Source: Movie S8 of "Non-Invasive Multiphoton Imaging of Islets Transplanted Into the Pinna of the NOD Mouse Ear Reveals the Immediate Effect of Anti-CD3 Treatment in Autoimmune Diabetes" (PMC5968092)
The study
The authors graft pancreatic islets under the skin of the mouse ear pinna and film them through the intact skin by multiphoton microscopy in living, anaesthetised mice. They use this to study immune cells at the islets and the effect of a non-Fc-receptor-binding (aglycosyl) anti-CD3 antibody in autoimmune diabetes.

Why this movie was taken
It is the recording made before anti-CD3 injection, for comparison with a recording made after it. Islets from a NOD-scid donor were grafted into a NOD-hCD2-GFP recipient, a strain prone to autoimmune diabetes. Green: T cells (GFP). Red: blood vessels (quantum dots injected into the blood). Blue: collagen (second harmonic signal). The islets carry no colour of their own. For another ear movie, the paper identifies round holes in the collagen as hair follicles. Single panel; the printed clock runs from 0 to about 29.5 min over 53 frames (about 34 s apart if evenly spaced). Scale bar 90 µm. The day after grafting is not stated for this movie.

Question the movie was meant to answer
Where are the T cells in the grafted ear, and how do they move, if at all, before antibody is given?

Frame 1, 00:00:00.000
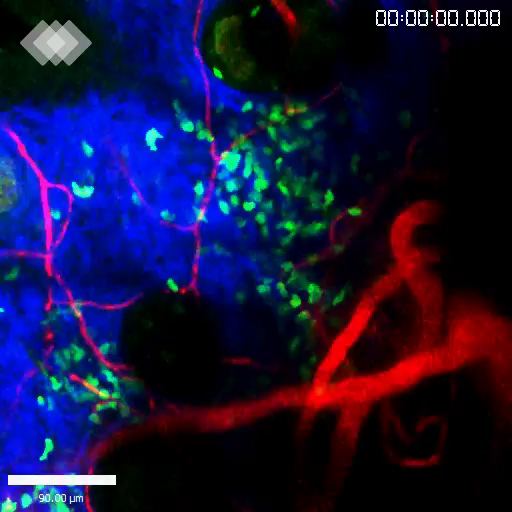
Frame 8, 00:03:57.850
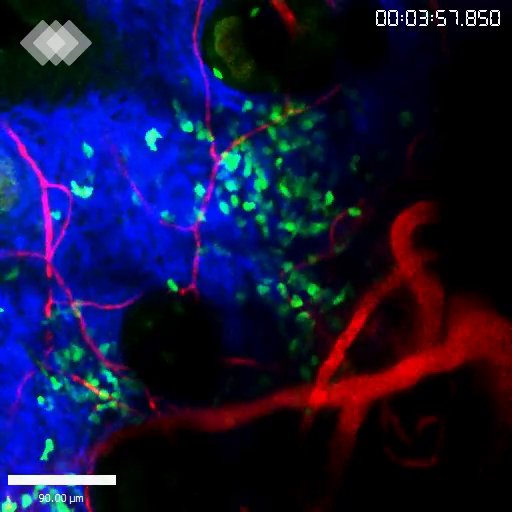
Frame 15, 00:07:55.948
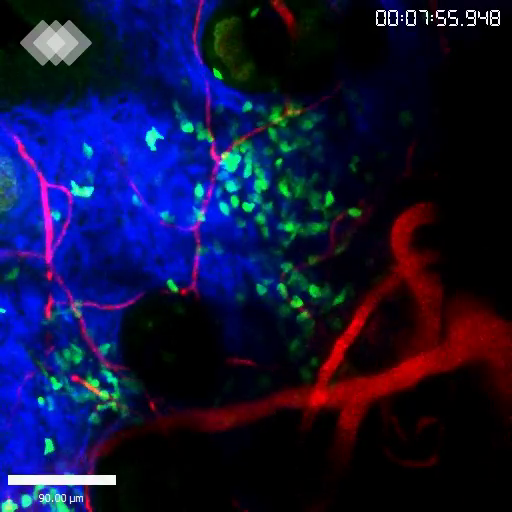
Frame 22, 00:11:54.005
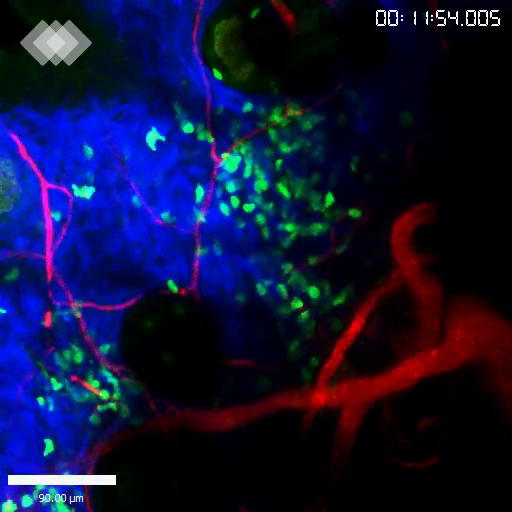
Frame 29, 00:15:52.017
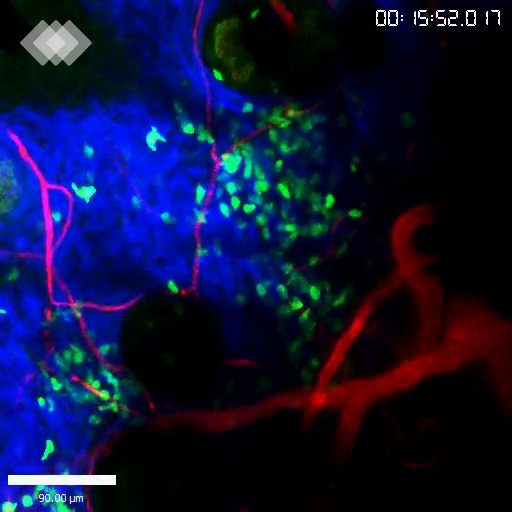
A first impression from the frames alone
One branch constricts at the start of recording while its larger neighbours hold their width. Frames: the oblique branch slims steadily over roughly the first 6 minutes (about 14 to 10 µm in the notes), including its dimmer upper part. The large vessel and the wide vessel crossing the branch's upper end change little. Its outline looks slightly beaded while narrow. It does not visibly re-widen, although its tracer keeps fading later without matching narrowing. Knowledge: arterioles constrict through smooth muscle, and cooling, sympathetic drive and anaesthesia all affect ear arterioles. Inference: the branch is an arteriole responding to the start of imaging, so this 'before' baseline may begin in a tissue that is still adjusting. The background does not explain it.

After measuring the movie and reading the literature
One ear vessel tightens, then later reopens
In the "before treatment" recording, one small vessel beside the T-cell crowd narrows by about a third within six minutes while its neighbours change little, and in the later recording the same vessel starts narrow and reopens to its old width, as a small artery would; what triggers it is unknown.

First, what is missing. There is no z-stack, wall label, flow direction or temperature record, and the evidence is one vessel in one animal. The suggested trigger, the start of imaging, came out against: none of three other measurable movies shows constriction at its start.

The narrowing itself is there. In S8, at half of its local peak, the oblique branch keeps 13.5-14 µm for about a minute, then falls to about 10 µm (lower part) or 9 µm (middle) by six minutes and stays there. Its dim upper part falls too, 14.4 to 11.6 µm, without a clear plateau. None of nine neighbouring segments changes by more than about 8%. Both edges move inward and the tissue is registered to 0.1 pixel.

Fading is excluded: simulated fading with a hidden black level barely narrows the branch and shrinks the large vessel more. Clipping in the first frames may exaggerate the lower and middle change, but the unsaturated upper part narrows as well.

The best test is S9, the later movie of the same field. The branch starts at 8-10 µm, holds for five minutes, and reopens to 14 µm at 10-12 minutes while its tracer dims; the large vessel stays near 16.5 µm for those first 15 minutes. The later re-narrowing is less secure because signal fails and the large vessel also shrinks somewhat. Reversible, selective change fits arteriolar smooth muscle. That is an inference.

The trigger is untested. This experiment was done at Glasgow, where the Methods imply ketamine/medetomidine; medetomidine constricts peripheral vessels. Slow spontaneous vasomotion, handling and the tracer injection remain open. Spontaneous constriction of mouse ear arterioles has been filmed before, more often in conscious than in anaesthetised mice (PMC4188025). What remains new is a slower single example beside an islet graft.

The paper does not report it in the text read. Supplementary Fig. 1 prints the wide and narrow states as "before" and "after" stills, although the narrowing happened before antibody.

Does it touch the T-cell result? T-cell turnover is unrelated to vessel width in 3 of 3 regions of S8. In S9 it follows width in 1 of 3 regions, next to the branch, where bleed-through and drift may contribute. S9 turnover is already higher while the branch is narrow, though the files differ in gain. So reopening is unlikely to explain the whole effect, but a local link is not excluded. The practical lesson is modest: this "before" baseline was not a steady vascular state.

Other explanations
1. Fading or display black level. Against: relative widths, simulation, 23 min of steady lower/middle width during fading, S9 widening. About 2%.
2. Clipping in the first frames. For: peaks 243-248, and a hidden 1.5x peak would explain a good part of the lower/middle fall. Against: unsaturated upper part narrows; S9 widens at peaks of about 115-155. As sole cause about 3%; may exaggerate the size.
3. Tilt or z shift. Against: registration and neighbours; but no stack, and S9 drifts continuously. About 4%.
4. Passive change from pressure or mounting. For: the large vessel also declines slowly. Against: only the branch changes fast, and it reverses. About 8%.
5. Laser or scan start as trigger: not reproduced in 3 of 3 measurable movies; about 8%.
6. Handling, i.v. tracer or anaesthetic dose: timing not stated; open.
7. Cooling: stage and ear mount were set to 37 °C, actual temperature unknown; less likely, not excluded.
8. S9 dilation as an effect of anti-CD3 or the injection: one animal, no isotype movie of this field; cannot tell.

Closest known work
NEAREST: PMC4188025 (opened): two-photon imaging of mouse ear arterioles; vasomotion or irregular constriction in 71% (n=7) of arterioles in conscious mice, 14% (n=7) under anaesthesia; ganglion block dilates them. Same: organ, method, spontaneous arteriolar diameter change. Differs: about 35 µm vessel, seconds rather than minutes, isoflurane, no graft. Left as new: only a slower, one-vessel example (about 14 to 9 µm, over 5 min) beside an islet graft.
PMC6336806 (opened passages): mouse skin, slow metabolic oscillations of 2.4-10 min and flow oscillations; no vessel diameters.
PMC13235014 (opened passages): alpha2 vasoconstriction and skin flow in sedated rats; no arteriole imaging.
PMC6048163 (opened passages): multiphoton mouse ear vessel diameters, evoked by VEGFA.
PMC6435642 (listing only, not opened): vasoreactivity of lung isografts.

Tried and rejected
Rejected as sole cause: fading, hidden black level, clipping, lateral drift, general shrinkage. Absolute-threshold widths were discarded because they fall in most vessels with fading.
T cells against vessel width: S8 rho -0.07, 0.11, -0.09 (no relation). S9 raw rho 0.35, 0.58, 0.05; detrended 0.20 (p=0.20), 0.47 (p=0.001, overstated because frames are autocorrelated), -0.16. The positive region touches the branch itself, so bleed-through and drift may contribute; the link is neither shown nor excluded. My first statement that turnover simply does not follow the vessel was too strong. Turnover in S8 was 0.005-0.006 during constriction and 0.005-0.008 later; S9 began at about 0.026 with the branch still narrow, but gain and compression differ between files.
S9 widths after 25 min not used: weak signal.

